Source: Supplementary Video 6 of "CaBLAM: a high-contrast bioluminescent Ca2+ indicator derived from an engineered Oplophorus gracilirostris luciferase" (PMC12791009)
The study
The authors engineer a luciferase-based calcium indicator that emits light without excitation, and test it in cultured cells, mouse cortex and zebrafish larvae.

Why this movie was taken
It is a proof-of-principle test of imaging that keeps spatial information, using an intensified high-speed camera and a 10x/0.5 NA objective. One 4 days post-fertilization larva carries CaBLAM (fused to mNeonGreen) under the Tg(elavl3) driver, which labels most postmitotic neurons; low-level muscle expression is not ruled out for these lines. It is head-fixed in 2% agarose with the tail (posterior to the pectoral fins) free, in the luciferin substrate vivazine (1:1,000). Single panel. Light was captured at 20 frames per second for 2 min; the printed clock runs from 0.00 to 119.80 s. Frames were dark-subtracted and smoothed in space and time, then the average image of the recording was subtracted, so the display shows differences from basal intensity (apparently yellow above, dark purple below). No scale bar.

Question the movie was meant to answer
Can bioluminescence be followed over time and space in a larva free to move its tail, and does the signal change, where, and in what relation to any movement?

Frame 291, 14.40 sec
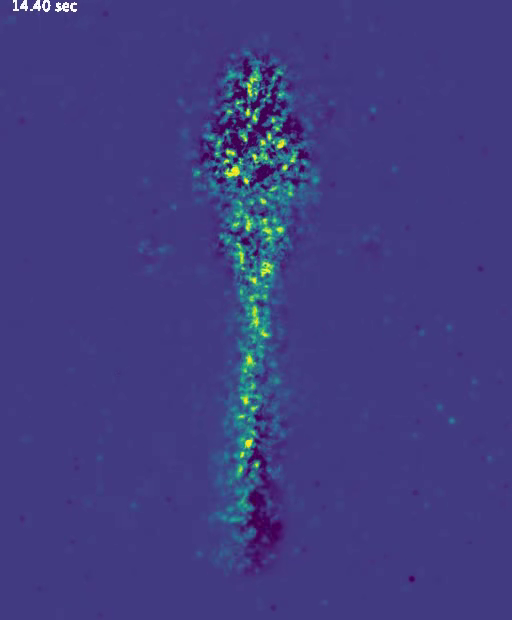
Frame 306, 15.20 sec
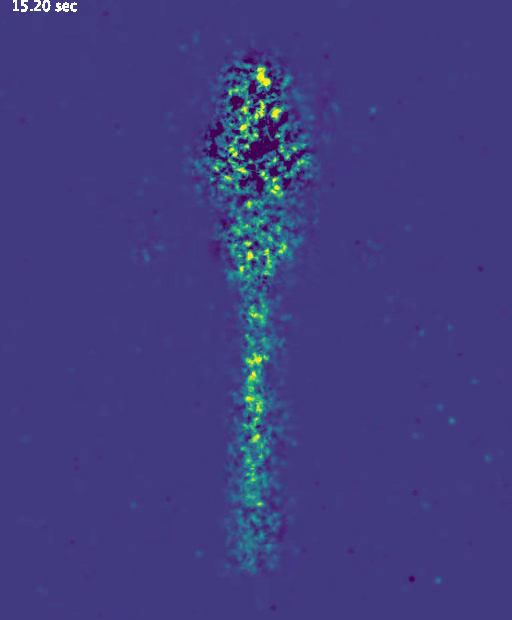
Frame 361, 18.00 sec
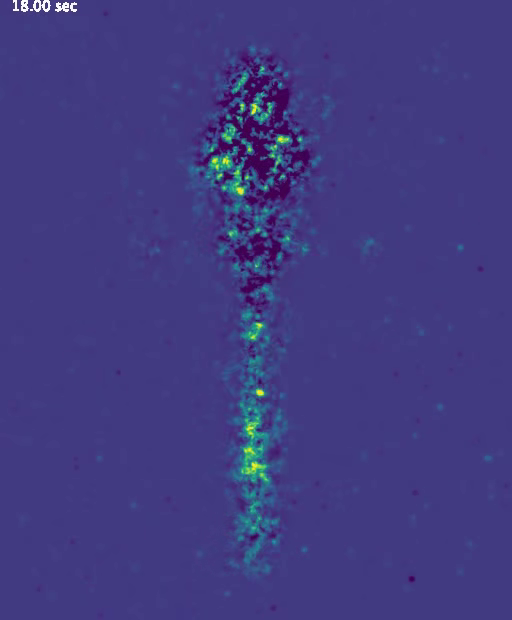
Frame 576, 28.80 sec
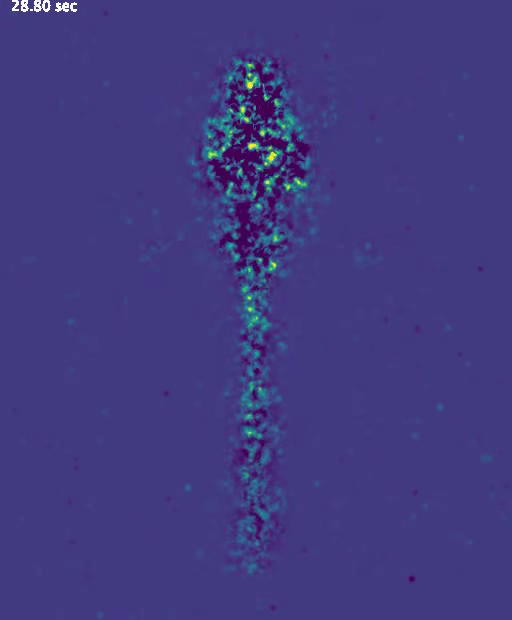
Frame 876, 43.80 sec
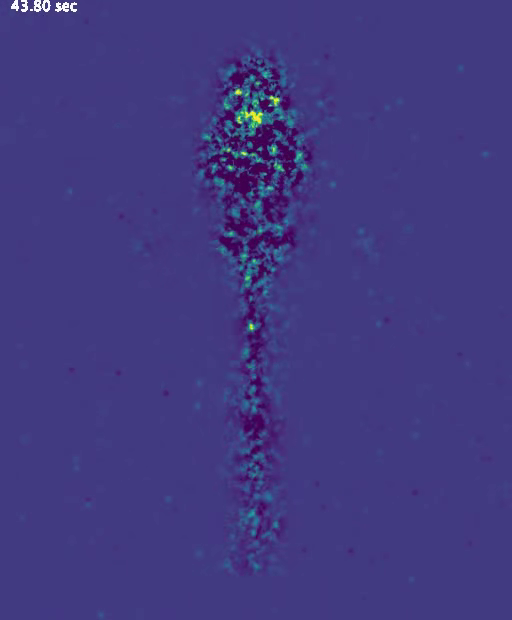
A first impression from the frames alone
Brain light rises with vigorous movements, with the forebrain later than the midbrain-hindbrain. Seen: averaged head light rises with the 14 s and 117 s movements and not clearly with the weaker ones. At 14.4 s the midbrain-hindbrain is raised before the forebrain, which rises by about 15.2 s. At the end the midbrain-hindbrain falls before the forebrain dims. Inference: a back-to-front sequence would fit ascending sensory feedback, a motor copy or arousal better than a forebrain command that starts the movement. The apparent threshold (strong movements only) is also unexplained. Head roll, scattered trunk light and the noise of only two events are serious alternatives.

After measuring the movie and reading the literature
Fish brain glows after its strongest tail flicks
In one fish larva carrying a light-emitting calcium sensor, the brain brightened with both of its strong tail movements (2 of 2), while a delay of the front of the brain behind the back was detected after only one of the two and depends on how it is measured.

The tests that would settle this cannot be run here: there is one larva, two strong movements, no calcium-insensitive control, no paralysed fish and no raw counts. The lag was detected in 1 of 2 movements.

A larva with a free tail made two strong movements, at 14 and 117 s, and several weak ones. Its head brightened with both strong ones (2 of 2). Every brain band rose by 3.3 to 9 times the spread of quiet windows, and more than in any of 13 spaced quiet windows. The increase is larger in the core of the head than at its edge and is on both sides. The tail stays bright for about ten seconds while the head fades in a few, so tail scatter does not explain it. Head position changed by about half a pixel at most. A small tilt or focus change remains possible: the lengthwise shift exceeds the quiet spread, and the authors note that tail pitch and roll affect their own counts in embedded fish. The strong-movements-only threshold is too sharp: the hindbrain also rose after 2 of 5 weaker movements and the forebrain perhaps after 1 of 5.

The forebrain delay is weak. At 14 s half-rise runs trunk 0.3, hindbrain 0.5, midbrain 0.7, forebrain 1.1 s, and none of 13 zero-lag simulations looks as late. At 117 s, 5 of 13 do, although a 0.4 s delay would be missed about a third of the time. The 14 s index falls by two thirds if the start is taken 0.2 s earlier, and a quiet forebrain bump at 52 s is nearly as tall as the response. The late side of the forebrain switches between events. The claimed earlier fall of the midbrain-hindbrain at the end is not seen.

Even a true lag would not give a direction of command. The sensor's peak moves from about 700 to 1500 ms as stimulation grows. Feedback, motor copy and arousal predict the same order, and a few command cells would be lost in a regional average. That the light is calcium in neurons is assumed, not tested here.

The source reports light after large movements and long-lasting tail brightness; its kymograph includes the head, unanalysed and with no evident head event. Weak motor-related forebrain signals in larvae are already reported, as is forebrain modulation by locomotion; in flies most activity follows walking onset. What remains is an expected head response seen without excitation light, and a lead from one event.

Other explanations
1. Chance overlap of a spontaneous forebrain bump with the 14 s response (about 45%). For: a quiet bump of nearly equal height at 51.6 s (60.4 against 61.2) and 5 of 13 zero-lag simulations matching 117 s. Against: 0 of 13 at 14 s. 
2. Real slower forebrain time course from how long each region fires, or sensor kinetics, without propagation (about 25%). For: CaBLAM peaks near 700, 800 and 1500 ms for 1, 5 and 40 pulses. Not tested here. 
3. Ascending feedback, motor copy or arousal (about 10%, sharing the same predicted order; this movie cannot separate them). A forebrain command is not excluded either: a few early cells would vanish in a band average. 
4. Measurement choice: start time, bands and windows (about 20%). For: index -0.14 to -0.82 across 0.4 s of assumed start. 
5. For the head rise: scattered trunk or tail light (under 10%). Against: head halo beyond 12 px changes +0.1 or less; tail stays bright about 10 s while the head fades. Against my reading: the 3-12 px head halo rose 1.66 (sd 0.90) at 14 s, the tail halo 5.3 and 4.6, and the trunk halo at 12-25 px 0.94 (sd 0.69) at 117 s, so some near scatter exists. 
6. For the head rise: tilt, focus, substrate or oxygen supply, or muscle light. Sideways roll is disfavoured; the rest are untested, and the authors do not rule out low muscle expression.

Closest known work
Nearest: PMC4841782 (Dunn 2016, passages opened): whole-brain imaging of larvae with motor-related signals in hindbrain and midbrain and, 'albeit weakly', forebrain. Same: movement-linked forebrain signal. Differs: fluorescence, fictive swimming; no lag in the passages read. 
PMC12791009 (source, opened): same larva; movement-linked light and tail persistence, no regional head response or lag. 
PMC13376501 (passages opened): locomotion modulates raphe and forebrain; raphe ablation reduces forebrain locomotor activation. Juvenile fish, cell level. 
PMC10168698 (passages opened): in walking flies most brain regions turn on at or after movement starts. Different animal. 
PMC5681248 (passages opened): GFP-aequorin light from motor neurons during escapes; warns of muscle; no brain regions. 
PMC6134141 (passages opened): hindbrain only, with real tail movement. 
LEFT AS NEW: only that the head rise can be seen by excitation-free imaging with a moving tail (2 events, 1 larva), unanalysed in the source; the lag is not established.

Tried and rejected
Pixel medians instead of means: same head rises. Forebrain-behind-trunk cross-correlation lag of 0.8 s at 14 s: set aside, because faster trunk decay alone lengthens it. 0 of 172 overlapping windows as a p value: replaced with 13 spaced windows. Midbrain-hindbrain as a block: no lag or lead against the hindbrain. Earlier statements now corrected: the rise does not fall evenly from trunk to forebrain (at 14 s forebrain exceeds midbrain), and non-expressing siblings do not control for motion. Forebrain dimming later at the file end: rejected; the file ends 2.6 s after the movement. Bands and indices were chosen after seeing the data.

